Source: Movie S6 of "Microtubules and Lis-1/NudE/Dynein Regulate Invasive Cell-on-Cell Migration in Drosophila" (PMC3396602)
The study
Border cells are a group of about 8 cells that form in the anterior follicular epithelium of the fly egg chamber, around two interior polar cells, and normally move as a cluster between the germ-line nurse cells toward the oocyte. The authors perturb microtubules and microtubule-interacting proteins and film the cells in cultured egg chambers.

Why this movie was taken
It shows an early stage 9 egg chamber with RNAi against Lis-1, a protein that works with the motor Dynein. Two RNAi lines are driven by a heat-shock flip-out actin-Gal4 (AFG), intended for all follicle cells, with 10xGFP. It is the counterpart of a control movie. Single panel, GFP only (white), one confocal section through the middle of the cluster. Polar cells have dimmer GFP; in the control movie's caption nuclei have very little. Anterior is left; the oocyte is off the image to the right. Printed clock 0.0 to 128.7 min over 100 frames, about 1.3 min apart. No scale bar.

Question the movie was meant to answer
How do the shape, extensions and position of the border cell cluster behave over time when Lis-1 is reduced?

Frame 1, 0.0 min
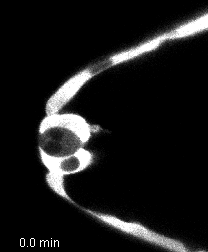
Border cells have rounded up around the polar cells at the anterior tip of the egg chamber but have not yet left the epithelium. The dimmer oval at the centre is the polar cell pair; bright border cells wrap it above, below and toward the germ line, and the small dark oval in the lower one is probably its nucleus, since nuclei hold little of this GFP. On both flanks the cluster still touches the thin follicular epithelium, and the dark interior is unlabelled nurse cells.

From other work, polar cells secrete Unpaired, which activates JAK/STAT and specifies border cells; guidance receptors for oocyte-derived ligands then bias Rac-driven protrusions, and E-cadherin gives grip on nurse cells. Detachment requires the cluster to loosen its contacts with epithelial neighbours. Lis-1 helps Dynein work on microtubules, so its loss could disturb cell shape, adhesion or protrusion; the movie tests which behaviours suffer.

One border cell already sends a short, tapering extension between the nurse cells toward the oocyte, so protrusion can at least begin. GFP reports Gal4 activity, not how far Lis-1 has fallen, and one dim follicle cell shows that expression is uneven. A single section may also miss other protrusions.

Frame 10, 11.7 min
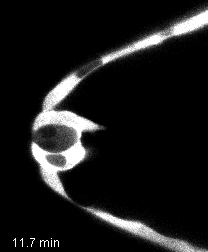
The upper border cell is rebuilding its slender extension as a broad, wedge-shaped lead protrusion, without yet pulling the cluster forward. Until about 5 min the extension stayed dim, partly separated from the cell in this section, and its tip drew back slightly. Between about 6 and 10 min its base became continuous with the cell, the rounded body tapered into it, and the tip returned to its starting reach. The net change is therefore widening. Cytoplasm probably flowed into a Rac-dependent actin protrusion, although part of the extension may simply have moved into the focal plane.

The lower border cell has no sharp process in this section, but a faint haze lies ahead of it throughout, so it or a neighbour may already be protruding above or below the plane. In other work a strong protruder suppresses its neighbours; this section cannot show whether that happens here. The polar cells, whose two nuclei show as darker areas, remain at the anterior tip, and their upper nucleus ends slightly anterior to the lower one. Both flanks still touch the epithelium; the slight shift anteriorly is shared with it. Cells under Lis-1 RNAi can therefore still build a directed protrusion, while detachment has not occurred.

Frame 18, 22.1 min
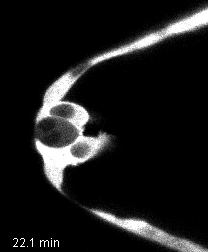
Leadership is passing from one side of the cluster to the other: the upper border cell has lost its protrusion in this section and a border cell below the polar cells now has one. The upper cell's wedge frayed into small prongs by about 18 min and was still long at 19.5 min. It then left within about 3 min, with a rounded cell, its nucleus in view, and only a haze ahead of it. Below, the faint haze seen from the start lengthened from about 17 min and became a broad process between the nurse cells by 22 min, while the nucleus beneath moved germ-line-ward relative to the polar cells by more than its own diameter.

The two processes overlapped near 19 min, so this is not a clean case of one dominant protruder holding its neighbour down. Rac activity probably fell in one cell and rose in the other, with myosin contraction perhaps aiding retraction. However, one process turned to haze as the other emerged from haze, so rolling or a focal shift may have carried one out of the section and the other in.

The polar cells remain at the anterior tip and both flanks stay attached, so protrusions can form and turn over here without yet yielding detachment.

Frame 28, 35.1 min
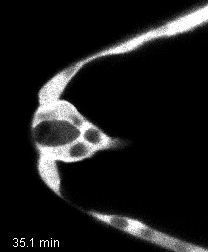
The border cells now have one leader, and the cluster behind it has begun to turn. The leader's protrusion extends between the nurse cells by about 25 min, then keeps roughly the same reach for 10 min, fluctuating but not pulling the cluster forward. Its nucleus lies just ahead of the polar cells, in the base of the tapering process. Two nuclei resolve on this side from about 25 min, so at least two border cells lie there.

The line joining the two polar nuclei, tilted across the chamber's axis at 22 min, swings until the upper nucleus leads anteriorly and the other lies behind it. The upper border cell's nucleus slides anteriorly in the same sense and fades, and from about 34 min another border cell nucleus enters between it and the leader, giving the cluster a wedge shape. This shared direction suggests that polar and border cells rotate together, as reported in migrating clusters (PMC5382290), although nuclei fading in and out show that cells also shift through the section.

Sustained Rac activity in the leader, spread through E-cadherin contacts, probably keeps followers quiet. The stable reach suggests that extension is no longer limiting; release from the epithelium or traction on nurse cells may be. Both flanks remain attached and the polar cells stay at the anterior tip.

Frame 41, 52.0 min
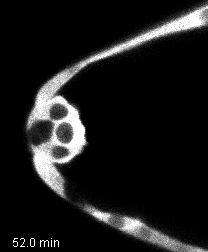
The leader border cell has lost its protrusion and the whole cluster has turned and rounded up against the anterior tip. The process is almost gone at 40 min, stands at full reach again at 41.6 min, and is reduced to small prongs by 43-44 min. Such jumps within a frame or two mean that it partly slipped in and out of the section. The body's retreat is steadier: the leader's nucleus moves back toward the anterior tip by about one and a half nuclear diameters, until it lies between those of its neighbours with thick cytoplasm on the germ-line side.

The polar pair keeps turning in the earlier sense. Its two nuclei lie one behind the other at 43 min, and by 51 min the anterior one has swung low while the other sits toward the upper germ-line side. The anteriormost upper border cell nucleus flattens and fades by about 49 min as the next moves into its place. The leader was therefore probably carried back partly by rotation, along with reduced Rac activity, lost grip on nurse cells or tension from the flanks; GFP cannot separate these.

The polar-cell area shortens by nearly half, but what leaves is mostly the paler cytoplasm; both polar nuclei stay in view. No neighbour sends out a comparable process in this section. Both flanks remain attached, so a second lead protrusion has come and gone without detachment.

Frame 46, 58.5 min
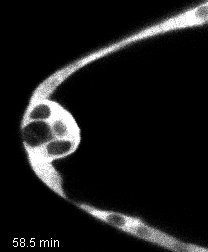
The border cells stay in a rounded, non-protruding state and are now sliding around the polar cells instead of moving toward the oocyte. Relative to the polar cells, the upper border cell's nucleus slides anteriorly against the epithelium, while the lower one appears larger and longer, reaching slightly germ-line-ward. A faint seam separates the two polar nuclei, and this pair keeps nearly the same orientation, so its large turn has slowed while its neighbours keep moving. In other work border cells can likewise slide over the polar cells (PMC5382290). The former leader's nucleus shrinks and dims between them, so it has moved partly out of the section; tilt, rearrangement or focal drift must contribute as well as in-plane turning.

The cluster's front briefly bears a small knob near 55 min, then becomes a smooth dome by 56 min. Low Rac activity with cortical myosin tension could produce this, though protrusions outside the section would be missed.

Both flanks remain attached: the border cells are mobile within the cluster, but the cluster has not detached.

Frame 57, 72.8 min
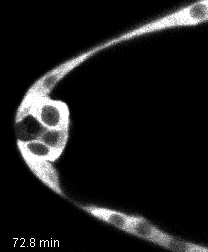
The border cells are circulating around the polar cells while the cluster stays attached at the anterior tip. Their nuclei shift in the same sense: the upper one flattens against the epithelium and fades, the former leader's moves to the upper germ-line side and grows large and sharp as it comes back into the section, and the lower one moves toward the centre. Between about 64 and 70 min, another nucleus appears and enlarges beneath them. The two polar nuclei hold roughly the same orientation until about 69 min, so this is more a sliding of border cells past the polar pair than a turn of the whole cluster.

Real movement best explains this coordinated order, though a follicle-cell nucleus clearing on the upper flank shows that focus or tissue position also shifted. The central nucleus now sits in dimmer cytoplasm, so a different, more weakly expressing border cell may have replaced the lower one there.

Small knobs form at the front near 61, 65 and 70 min, but none elongates, and the front ends flattened. Probably brief Rac activity is not stabilised against cortical tension. Motility persists, but without a sustained leader or release of the flanks it yields shuffling, not advance.

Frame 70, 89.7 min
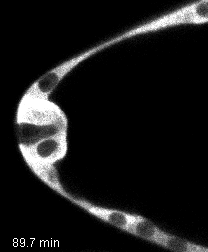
The border cells keep circulating around the polar cells, still held at the anterior tip with no lead protrusion. The circulation keeps its earlier sense: the upper nucleus (the former leader's) drifts anteriorly while the lower one moves germ-line-ward and tilts. After about 84 min the upper nucleus shrinks and by 90 min leaves only a haze, so that cell body is probably rolling out of the section. Follicle-cell nuclei clearing on both flanks show that focal or tissue drift contributes.

Between the bright cells, the dim central cell shows its own nucleus at about 74-77 min, with cytoplasm brighter than the polar cells' ahead of it. From about 78 min it lengthens into a narrow band that reaches nearly to the germ-line front, and a slightly brighter line still marks it off from the darker polar-cell area. It is therefore probably a weakly expressing border cell, as uneven driver activity would allow, being squeezed between its neighbours, although an elongated polar cell is not excluded.

A small corner at the front near 75 min and another near 79 min do not grow, and both flanks stay attached. Movement within the cluster still produces no detachment.

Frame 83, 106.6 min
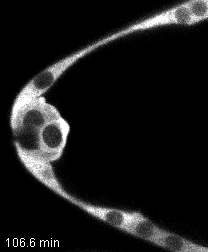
The border cells have turned far enough to carry a new cell to the germ-line front, but the cluster has not advanced. The formerly lower cell's nucleus swings forward and upward until it lies ahead of the others, keeping the earlier sense of circulation. Behind it, the dim band's nucleus is distinct by about 91 min and moves anteriorly and upward, separating from the darker polar-cell area at the tip. By 95-98 min its cytoplasm is clearly brighter than that area, supporting its identity as a moderately expressing border cell. The bright upper cell thins to a crescent against the epithelium, probably partly by leaving the section.

The front cell forms a small corner by about 101 min, which is a blunt, bright bulge by 106 min. Rac-driven extension may be restarting there, though cortical tension could still keep it short. A small knob also appears at the upper cleft with the epithelium. Both flanks remain attached: being at the front does not by itself bring a sustained protrusion or release.

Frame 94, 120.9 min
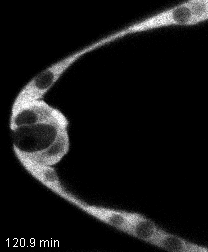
The cluster is still turning in place, and the polar cells now fill its core from the anterior tip almost to the germ-line front. Between about 109 and 112 min, the front border cell's nucleus and bright cytoplasm give way to dim material continuous with the polar-cell area, leaving only a thin bright border-cell rim ahead. This speed, and a brief drop of GFP across the whole tissue at 110.5 min, suggest that tilt or focal shift brought the polar pair in lengthwise, rather than the polar cells growing or migrating; flank nuclei also change slightly.

The upper nucleus moves anteriorly, keeping the earlier sense of circulation. A bright seam now separates it from the polar cells, supporting its border-cell identity. Another nucleus enters at the lower germ-line side, elongates along the polar cells by 114 min, then partly fades.

The blunt front bulge is gone by 109 min. The front then swells again into a broad, low bulge at about 113-116 min and sinks back, leaving a small bright corner at its upper side by 121 min. Rac activity probably restarts without being sustained, although the new section may exaggerate the swelling. With both flanks attached, turning has still not become advance.

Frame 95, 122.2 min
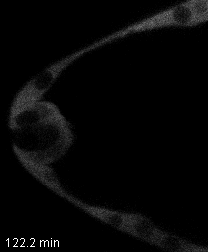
The border cell cluster remains attached at the anterior tip, and nothing in this 1.3 min shows a real change in its behaviour. GFP drops together in border cells and follicle cells, far too fast and uniformly for protein loss or a Gal4 change, so this is a change in signal collection or focus, not cell death or bleaching confined to the cluster.

The border cell nucleus at the lower germ-line side and the follicle cell nucleus on the lower flank both fade, while more distant follicle nuclei remain, which points to a slight shift in section. The seam between the upper border cell and the polar cells is also lost, but in so weak a signal this is no evidence that their contact changed.

The front border cells now meet in a blunt point slightly farther toward the germ line, replacing the two corners. This could be a weak, probably Rac-driven extension, but a different section through the same rim would look alike. Both flanks are still joined to the epithelium.

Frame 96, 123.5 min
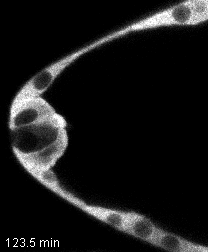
The border cell cluster is unchanged in state: it is still seated at the anterior tip, and the previous frame was only a brief disturbance of imaging. GFP returns within 1.3 min in border cells and follicle cells alike, much too fast for new synthesis, so neither bleaching nor leakage from dying cells explains the drop. The lower germ-line-side border cell nucleus, the lower-flank follicle nucleus and the seam between the upper border cell and the polar cells all reappear, so that contact was never lost.

The blunt point I tentatively read as a weak extension is gone and was probably a different section through the rim. The bright corner present before the drop is back at the upper germ-line front, now as a small knob set off from its neighbours, probably the tip of a border cell only partly in this section. It may be a short Rac-driven protrusion, but it barely projects beyond the rim and did not arise within this interval. Both flanks remain joined to the epithelium.

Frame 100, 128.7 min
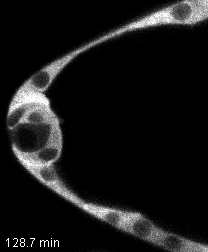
The border cells are still rolling around the polar cells as the movie ends, and the cluster never leaves the anterior tip. The upper nucleus slides anteriorly and flattens against the epithelium, keeping the earlier sense of circulation. Behind it another border cell nucleus appears from about 127 min, while the lower germ-line-side one sharpens. The polar-cell area shortens as border cell cytoplasm thickens ahead of it, probably because the pair is tilting partly out of the section again; most follicle nuclei stay in view, so focal drift alone explains this poorly.

GFP dips briefly again at 124.8 and 127.4 min. A blunt point at the middle of the front returns with the first dip and vanishes by 126 min, which fits a shifted section better than a growing extension. The bright knob also merges into the rim by about 126 min. A bright cell bulges at the upper cleft, still joined to the epithelium.

Over 129 min, these cells protrude and rearrange but neither sustain a leader nor release their flanks. Reduced Lis-1 may impair Dynein-dependent control of adhesion or polarity. However, one of the study's control clusters also turns in place and stays attached for 110 min, so one RNAi chamber cannot establish that.

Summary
Polar-cell signals activate JAK/STAT and specify border cells (PMC9519887). From other work, oocyte ligands then bias Rac-driven protrusions, E-cadherin grips nurse cells, and the cluster must loosen its epithelial contacts to leave. Here the border cells wrap the polar cells at the anterior tip and stay there for all 128.7 min.

One border cell starts with a slender extension, rebuilds it as a wedge by about 10 min, and loses it by 22 min. A second process, already visible as haze, then leads: it extends toward the oocyte by about 25 min, keeps its reach with fluctuations to 38 min, reappears once at full length at 41.6 min, and is gone by 43 min. The cluster does not follow either.

While the second process leads and retracts (about 25-51 min), the polar pair turns through roughly a third of a circle and the border cell nuclei shift in the same sense. The leader is carried back as the cluster rounds up. Afterwards the polar nuclei hold their orientation to about 69 min while border cells slide past them; circulation in the same sense continues to the end, with focal drift contributing. Only short knobs or blunt bulges form at the front. GFP drops at 93.6, 110.5, 122.2 and 124.8 min affect all cells and are imaging disturbances. Protrusion and motility therefore occur without detachment.

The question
When Lis-1 RNAi is expressed, the cluster keeps its anterior position and both flanks remain joined to the epithelium (0.0 and 128.7 min). Its shape goes from a rounded group to a tapered wedge (35.1 min), then to a compact dome (from about 50 min). It shows two successive germ-line-directed extensions in the first 43 min, and afterwards only short ones.

The study's control movies set the comparison. One control cluster, with a prominent front extension, pulls away within about an hour, trailing a thin tether. Another turns in place and stays at the anterior end for 110 min, but still sends long extensions after 100 min. So staying attached and turning are not peculiar to this chamber; the long absence of a lead extension is the clearer difference. The controls used slbo-Gal4 rather than AFG, GFP does not report knockdown, protrusions outside the section are missed, and the chamber may have been filmed before its normal departure. The movie answers clearly for this chamber and only partly for the effect of Lis-1.

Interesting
1. The cluster turns while anchored, first with its polar cells (about 25-51 min), then largely by border cells sliding past them. Both behaviours are known in migrating clusters (PMC5382290), and a control does something similar before leaving, so turning is probably normal motility that persists without release. I am fairly confident of the turn in this section, less of its 3D form. Nuclear tracking in 3D, with separately marked polar cells, in control and RNAi chambers would test it.

2. Long protrusions give way to short knobs after about 43 min. Wild-type clusters almost always have an extending cell while they delaminate, and clusters that fail to raise E-cadherin make short, brief extensions yet still move internally (PMC9519887). Weak grip on nurse cells is therefore one explanation; reduced Rac activity or guidance, cortical tension, loss of the process from the section, and culture stress are others. Z-stacks with a Rac FRET sensor, E-cadherin and a myosin reporter would help, as would photoactivating Rac in one cell.

3. The junctions with both flanks are about a fifth broader in the second half of the movie than at the start. Adhesion or polarity may fail to remodel, drawing the cluster back into the epithelium; tissue flattening or a changed section could look similar. My confidence is low to moderate. Live E-cadherin and Par-3 imaging, and laser cutting of a flank to see whether the cluster advances, would distinguish these.

